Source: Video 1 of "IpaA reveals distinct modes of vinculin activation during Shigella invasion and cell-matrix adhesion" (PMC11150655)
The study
The authors examine how IpaA, a protein injected into host cells by the bacterium Shigella, acts on vinculin, a linker between cell adhesions and the actin cytoskeleton. IpaA has three vinculin-binding sites (VBS1-3).

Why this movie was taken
It is part of a cell adhesion assay under controlled shear stress. Human 1205Lu melanoma cells were transfected with one of two IpaA fragments: left panel, labelled A483, aVBD (all three sites, VBS1-3); right panel, labelled A524, aVBS1-2 (first two sites only). In the assay, calcein-labelled transfected cells are mixed 1:1 with unlabelled control cells; the movie appears to be phase contrast (grey), so the two populations are not distinguished by colour. Cells were perfused into a microfluidic chamber with a fibronectin-coated glass floor and left to adhere for 20 min before flow was applied, reaching a wall shear stress of 22.2 dyn/cm2. 20x objective. The printed clock gives elapsed seconds, 0.0 to 10.3 s, about 0.1 s per frame (the methods state one image every 200 ms). Scale not stated.

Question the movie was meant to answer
How do cells carrying each IpaA fragment behave on the surface when shear stress is applied, and do the two panels differ?

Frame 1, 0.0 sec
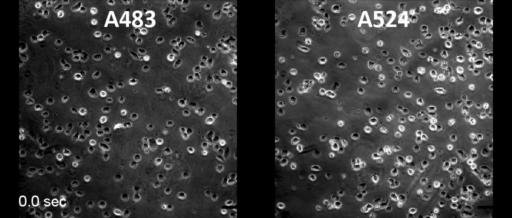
Melanoma cells are resting on fibronectin, held mainly by integrins. In adherent cells generally, talin links bound integrins to actin. When force stretches talin, it exposes buried sites that recruit vinculin, and vinculin's head binds talin while its tail binds actin, reinforcing the link. Vinculin is otherwise held closed by head-tail contact. IpaA's vinculin-binding sites resemble talin's and can engage the vinculin head without that stretching. The experiment asks whether carrying all three sites (A483) or only the first two (A524) changes how well young adhesions resist the drag of flow.

At this first time point both populations are at an early stage of attachment. Most cells are still compact and round, with the strong phase halos of thick bodies, and only a few are oval or elongated. I see no broad, flat lamellae, so their contact areas are probably small and their adhesions immature, though phase contrast shows neither adhesions nor vinculin. Some cells touch in pairs or clumps, which could shield neighbours or let them detach together. A single frame cannot tell firmly bound cells from merely settled ones. The A524 field starts more crowded, so retention should be judged against each panel's own start, and the likely mix with control cells will dilute any difference.

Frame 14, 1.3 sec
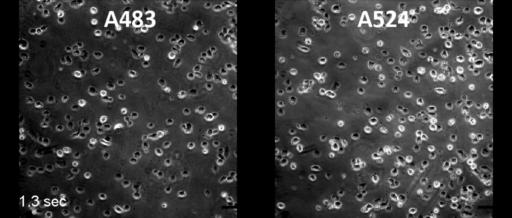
Drag has begun to load the A483 cells, sorting them into firmly held and loosely held. For about the first 0.7 s none moved; within the next 0.6 s roughly half shifted in broadly one direction, far too fast for crawling, so flow is probably pushing them passively. Several bright, rounded cells stay in place while a touching neighbour swings around them, and small clumps rearrange. This suggests that some cells have few anchors, or hold on partly through a partner, and pivot or slide before letting go; others already have integrin–actin links strong enough to resist. At least one bright cell has already come free: it creeps from about 0.8 s, then accelerates and has travelled about three cell diameters by 1.3 s. Reinforcing adhesions usually takes longer than this (talin-bound vinculin matures at about 0.03 per second in single-molecule work [PMC10354202]), so the load mostly tests links made during the 20 min of settling.

The A524 cells keep their positions throughout. That does not yet show stronger adhesion: flow may simply not have reached that field, as the two recordings need not start at the same point of the ramp. Nor can the moving A483 cells be identified as transfected or control.

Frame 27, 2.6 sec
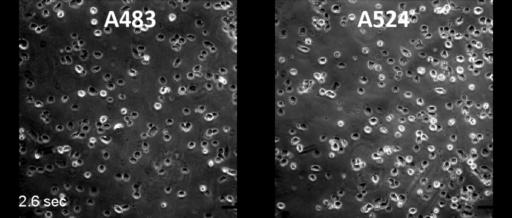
Drag now carries a minority of A483 cells from pivoting into full release, while most neighbours hold. Rounded cells leave small clumps and travel separately in the same direction, consistent with too few load-bearing integrin–actin links. One released cell passes its former partners and continues downstream. Another slows and meets a stationary cell. Two more leave a cluster in turn, and the leader draws up against an anchored pair. These may be brief captures by cell–cell contact, or just collisions.

Even the fastest cover only several cell diameters per second. A free cell beside the wall at the target shear should move far faster, so flow is probably still low, or transient bonds and surface contact are braking them. Phase contrast cannot separate rolling from sliding. Others drift in from upstream, so cell counts alone would understate detachment.

The A524 cells remain in place, without visible jostling, so they still may not have felt comparable flow; a VBS3 effect cannot yet be inferred.

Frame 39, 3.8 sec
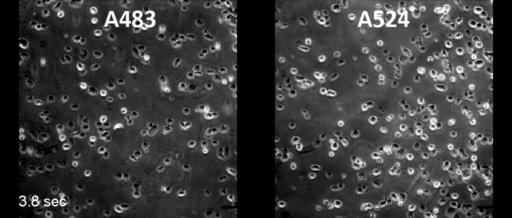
Flow now appears to load both populations. From 3.1 s the A524 cells begin to shift, and within about 0.2 s a third or more have moved, with touching cells separating or swinging to new positions in small clumps; most then settle. This resembles the first response of the A483 cells about 2.4 s earlier, so the earlier stillness of the A524 cells probably reflected later onset of flow rather than stronger adhesion. The panels should therefore be compared by time since loading, not by the clock.

Among A483 cells, those already free travel faster, some smearing along the flow direction. One runs up to an anchored pair, passes it within a few tenths of a second, then accelerates away, supporting weak, transient contact or collision rather than lasting capture. Rising flow, or lift off the wall into faster fluid, could explain the acceleration. Most attached A483 cells still hold, even beside passing cells, so their integrin–actin links withstand the current load. Whether VBS3 contributes remains unresolved.

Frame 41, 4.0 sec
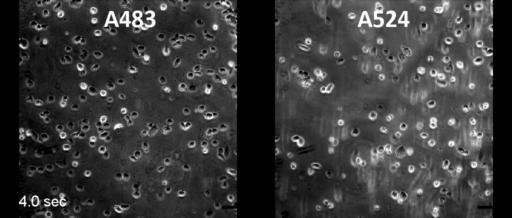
Adhesion now fails on a large scale among the A524 cells. After their first jostling most keep their places to 3.9 s, then a third to a half leave within about 0.1 s. Streaks several cell diameters long, aligned with flow, show freed cells travelling much faster than the A483 cells released earlier. Such synchrony points to a sharp rise in shear that exceeds many cells' strength at once. Within each cell, failure probably cascades: as one integrin–actin link breaks, its load passes to the rest. Clumps thin as some members leave and others stay. Many compact, bright cells hold, so roundness alone does not predict weak attachment.

The A483 cells mostly keep their places, with only a few loose ones drifting, although they began moving over two seconds before the A524 cells did. VBS3 strengthening anchorage, perhaps through vinculin, would fit this first contrast. However, A524 shows the fast streaks and A483 does not, so the sharp rise may simply not have reached the A483 field. Response to a comparable load is still needed to judge.

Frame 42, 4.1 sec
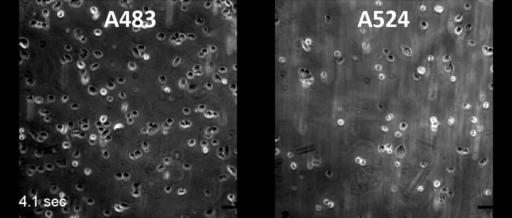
Adhesion failure continues through the A524 population: within another 0.1 s, roughly half of the cells still in place have gone, leaving about a third of those present at 3.9 s. Longer flow-aligned streaks show freed cells, including some from upstream, racing past. The survivors seem to be those with greater total bond strength. One broad cell stays put while the bright, round cell beside it vanishes, consistent with a larger contact area sharing the load, and it looks slightly drawn out along the flow, as expected for a deformable cell held at its base. Yet several small, bright cells also hold, and other pairs lose one or both members, so neither spreading nor contact with a neighbour reliably decides the outcome.

The A483 cells now also meet faster flow, since streaks several cell diameters long cross their field and a few attached cells blur or shift; about one in ten has gone. Most nevertheless remain in place. VBS3-dependent anchorage would give this, but the streaks are fewer and generally shorter than in A524, so shear may still be lower there or only beginning to rise.

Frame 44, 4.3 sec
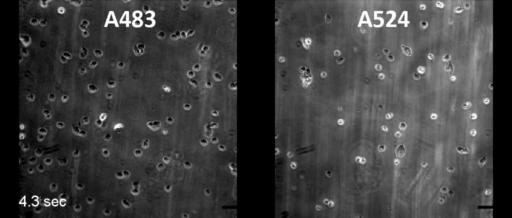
A wave of adhesion failure now reaches the A483 cells: over about 0.2 s roughly a third to two-fifths of those in place detach, mostly between 4.1 and 4.2 s, and long flow-aligned streaks cross their field. It follows the A524 wave by only about 0.1–0.2 s, so part of the contrast between the panels is a lag in loading. Survivors in both fields were on average only slightly less bright than their whole population just before the wave. A flatter body, with less drag and more bonds sharing the load, may therefore help, but appearance alone does not decide which cells hold.

Release is slowing among the A524 cells, probably because the weakest have already gone. A compact trio loses two members by 4.2 s while the third stays; another cluster keeps its shape until then, but only one cell remains by 4.3 s. Neighbours thus differ in integrin–actin anchorage, and clumping does not ensure retention.

Relative to 3.9 s, a little over half of the A483 cells remain, against a little over a quarter of the A524 cells. This still favours a VBS3 contribution, but matched shear is unproven.

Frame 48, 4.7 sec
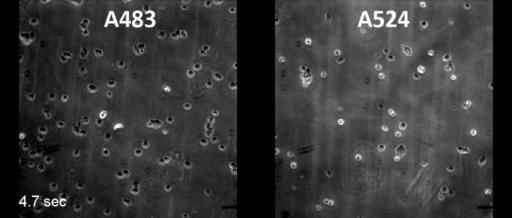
Detachment is tapering in both populations, leaving cells whose adhesions mostly withstand the present load. Fewer streaks cross either field, probably because fewer cells are being freed, though a lull in flow could look similar.

The late failures are individual and staggered. Among the A524 cells, one bright, rounded cell slides about a diameter along the flow by 4.4 s and is gone by 4.5 s. A nearby bright cell has also left by then, while another holds until 4.5 s and is gone by 4.6 s. Under sustained load, bonds can break one after another until a cell releases, so weak adhesions need not fail together. One touching pair swings without leaving, suggesting some anchors remain, while other pairs lose a member.

The A483 cells lose at least as many members over the same 0.4 s, and one cluster draws out along the flow, perhaps with an arriving cell. Their larger remaining population still favours a VBS3 contribution, but shear remains unmatched and control cells are indistinguishable.

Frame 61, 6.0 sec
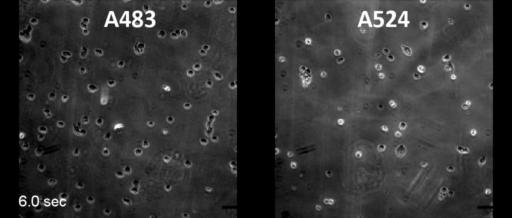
Most remaining cells now resist the load, while a few weakly held cells creep or break free one by one. Sparse flow-aligned streaks indicate that flow continues, so the holding cells are still being tested. Among the A524 cells, a small bright cell shifts downstream beside its broad neighbour and is gone by 5.1 s; the broad cell holds. Another creeps part of a diameter and detaches around 5.4 s. One elongated bright pair slides most of a cell diameter downstream over the whole interval without leaving, far slower than a free cell, suggesting bonds that break and re-form, or tethers that stretch.

The A483 cells fail more often here, about eight or nine losses against about three in A524: a cluster shrinks to one cell by 5.6 s, and a bright, round cell that had held through the main wave creeps about a diameter downstream before being swept away at 6.0 s, leaving its darker neighbour. The larger remaining A483 population therefore reflects the main wave, not an absence of late failure. That still fits VBS3-aided anchorage, without proving equal shear.

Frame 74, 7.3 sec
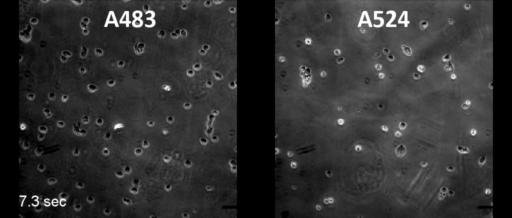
Most of the remaining cells are now stably anchored, and failure is confined to a few slow, individual releases. Streaks are fainter but still cross both fields, so the load has not stopped. Among the A524 cells, the elongated bright pair that had been sliding moves about another diameter downstream by 6.2 s, lingers there until about 6.5 s and is gone by 6.6 s. Its pause suggests that a last few bonds or a stretched tether held it briefly, so slow slippage here ended in release rather than arrest. Another cell leaves between 6.9 and 7.1 s without first shifting noticeably, and a third, bright cell creeps downstream but stays.

The A483 cells hold almost completely once the cell released at 6.0 s has gone. One bright cell slides most of a diameter from roughly 6.9 s without leaving. These few late losses are too small to compare strengths; the larger A483 remainder still fits VBS3-aided anchorage, with shear unmatched.

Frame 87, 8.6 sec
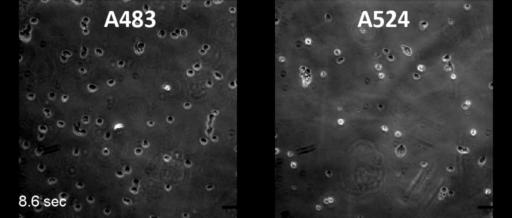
Both populations remain mostly anchored, but sustained drag still finds weak adhesions one cell at a time. Among the A524 cells, one member of a touching pair holds until about 7.7 s, then peels away from its partner, slides more than a diameter at increasing speed by 8.1 s and is gone by 8.2 s; the partner stays. A bright, rounded cell instead shifts only a small step along the flow at about 7.8 s and pauses there, before being pulled off at 8.3 s and gone by 8.4 s. Creep before release suggests bonds failing in turn while the remaining ones stretch or re-form. The quickening slide suggests that each lost link loads the rest harder, until the last give way.

The A483 cells also lose a bright, rounded cell by 7.5 s, one or more touching cells at the field edge around 8.0 s, and a small cell by about 8.4 s. Late failure is therefore no rarer in A483 here. Its larger remaining population still reflects the main wave, fitting VBS3-aided anchorage but not proving it without matched shear.

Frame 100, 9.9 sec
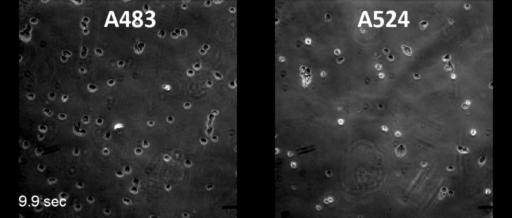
Nearly all remaining cells in both populations now hold under flow, and failure has become rare. Faint flow-aligned streaks, including one beside an A524 cell at 9.2 s, show that the load continues. The one clear A524 loss is a bright, rounded cell beside a darker partner: it barely shifts up to 9.0 s and is gone by 9.2 s, while the partner stays. With so little creep beforehand, its last integrin–actin links probably failed almost together. The brighter halo may mean a thicker body, with more drag and a smaller base, yet other bright cells hold.

The A483 cells show no clear loss. One slides about a diameter along the flow by 9.9 s but stays on the surface, probably slowed by bonds that re-form or by a tether. A single loss cannot distinguish the fragments. The larger A483 remainder, set mainly by the earlier wave, still fits VBS3-aided anchorage, with shear unmatched.

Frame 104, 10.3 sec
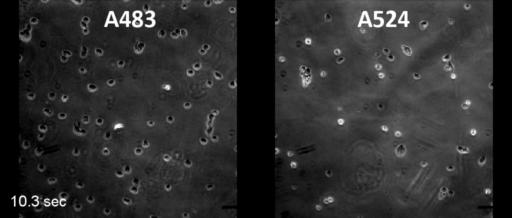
Both populations hold: over these last 0.4 s I see no A483 or A524 cell detach or clearly slide, and the A483 cell that had slipped by 9.9 s keeps its new place. The remaining adhesions probably balance the drag, with enough integrin–actin bonds sharing the load or re-forming as others break. So short an interval says little about long-term stability, and no distinct streaks confirm the flow at this moment.

The movie ends with clearly more A483 than A524 cells on the fibronectin, roughly one and a half to two times as many, although the A524 field started more crowded. Most of that gap opened during the abrupt wave of detachment, not in the late, sporadic losses. The result fits VBS3 helping IpaA engage vinculin in a way that strengthens young adhesions. It remains an inference: vinculin is not seen, transfected and control cells cannot be told apart, and the two fields met flow at different times and perhaps at different shear.

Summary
Melanoma cells hold to fibronectin through integrins linked to actin by talin and vinculin. IpaA's vinculin-binding sites can engage vinculin without talin being stretched, so they might strengthen young adhesions. At 0 s both populations are mostly compact and round. The A483 cells begin to shift and pivot at about 0.7–1.3 s, the first comes free in that time, and more roll or slide away by 2.6 s. The A524 cells stay still until 3.1 s, probably because flow reached them later. At 3.9–4.1 s adhesion fails abruptly in about two-thirds of the A524 population. A smaller wave reaches the A483 cells at about 4.1–4.3 s. Such synchrony suggests a sharp rise in shear that exceeds the strength of many adhesions. From about 4.7 s losses are sporadic: many cells creep before release, others leave suddenly. By 10.3 s the survivors hold, with roughly one and a half to two times as many A483 as A524 cells, although A524 began more crowded.

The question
Partly answered. Cells in both panels jostle, detach in a rapid wave and leave a resistant remainder, but A524 loses a much larger share: relative to 3.9 s, roughly a quarter of the A524 cells remain against a little over half of the A483 cells. The contrast between 3.8 and 4.3 s shows this best; 7.3 and 10.3 s show that it persists. Late losses are similar in proportion, so the difference arises mainly during the wave. This fits VBS3 strengthening adhesion beyond what VBS1-2 provides, probably through vinculin. The movie cannot prove it: there is one field per fragment, flow began at different times and may have differed in strength, transfected and control cells cannot be separated, and neither vinculin nor an untransfected reference is shown.

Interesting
1. The A483 cells experienced about three seconds of gentle motion before their main wave; A524 had under one. Many A483 cells moved yet remained. Gentle loading may have allowed new bonds or force-strengthened ones, confounding the comparison, although talin-bound vinculin matures at only about 0.03 per second in single-molecule work [PMC10354202], slow for such a lead. Motion: confident; strengthening: speculative. Test: give both fragments identical steps and ramps, measuring local flow with beads.

2. Late release is often slow. The elongated A524 pair slides from about 4.5 s and is lost by 6.6 s, an A524 cell peels off its partner over 7.8–8.2 s, and an A483 cell creeps for over a second before leaving at 6.0 s. Another A483 cell slips at about 9.7 s and stays. Bonds may break and re-form, or membrane tethers may stretch. Sliding: confident; mechanism: uncertain. Test: image integrin, vinculin and membrane by TIRF during flow, with integrin-blocking antibodies.

3. A483 survivors look darker than A524 survivors, but their panel is dimmer overall, and relative to local background the two look alike. In both, survivors were only slightly less bright beforehand than their whole population. Halo brightness thus gives no evidence that VBS3 promotes flattening, and resistance may lie in bonds that phase contrast cannot see. Moderate confidence. Test: measure contact area and height before flow in labelled transfected cells and relate them to survival.

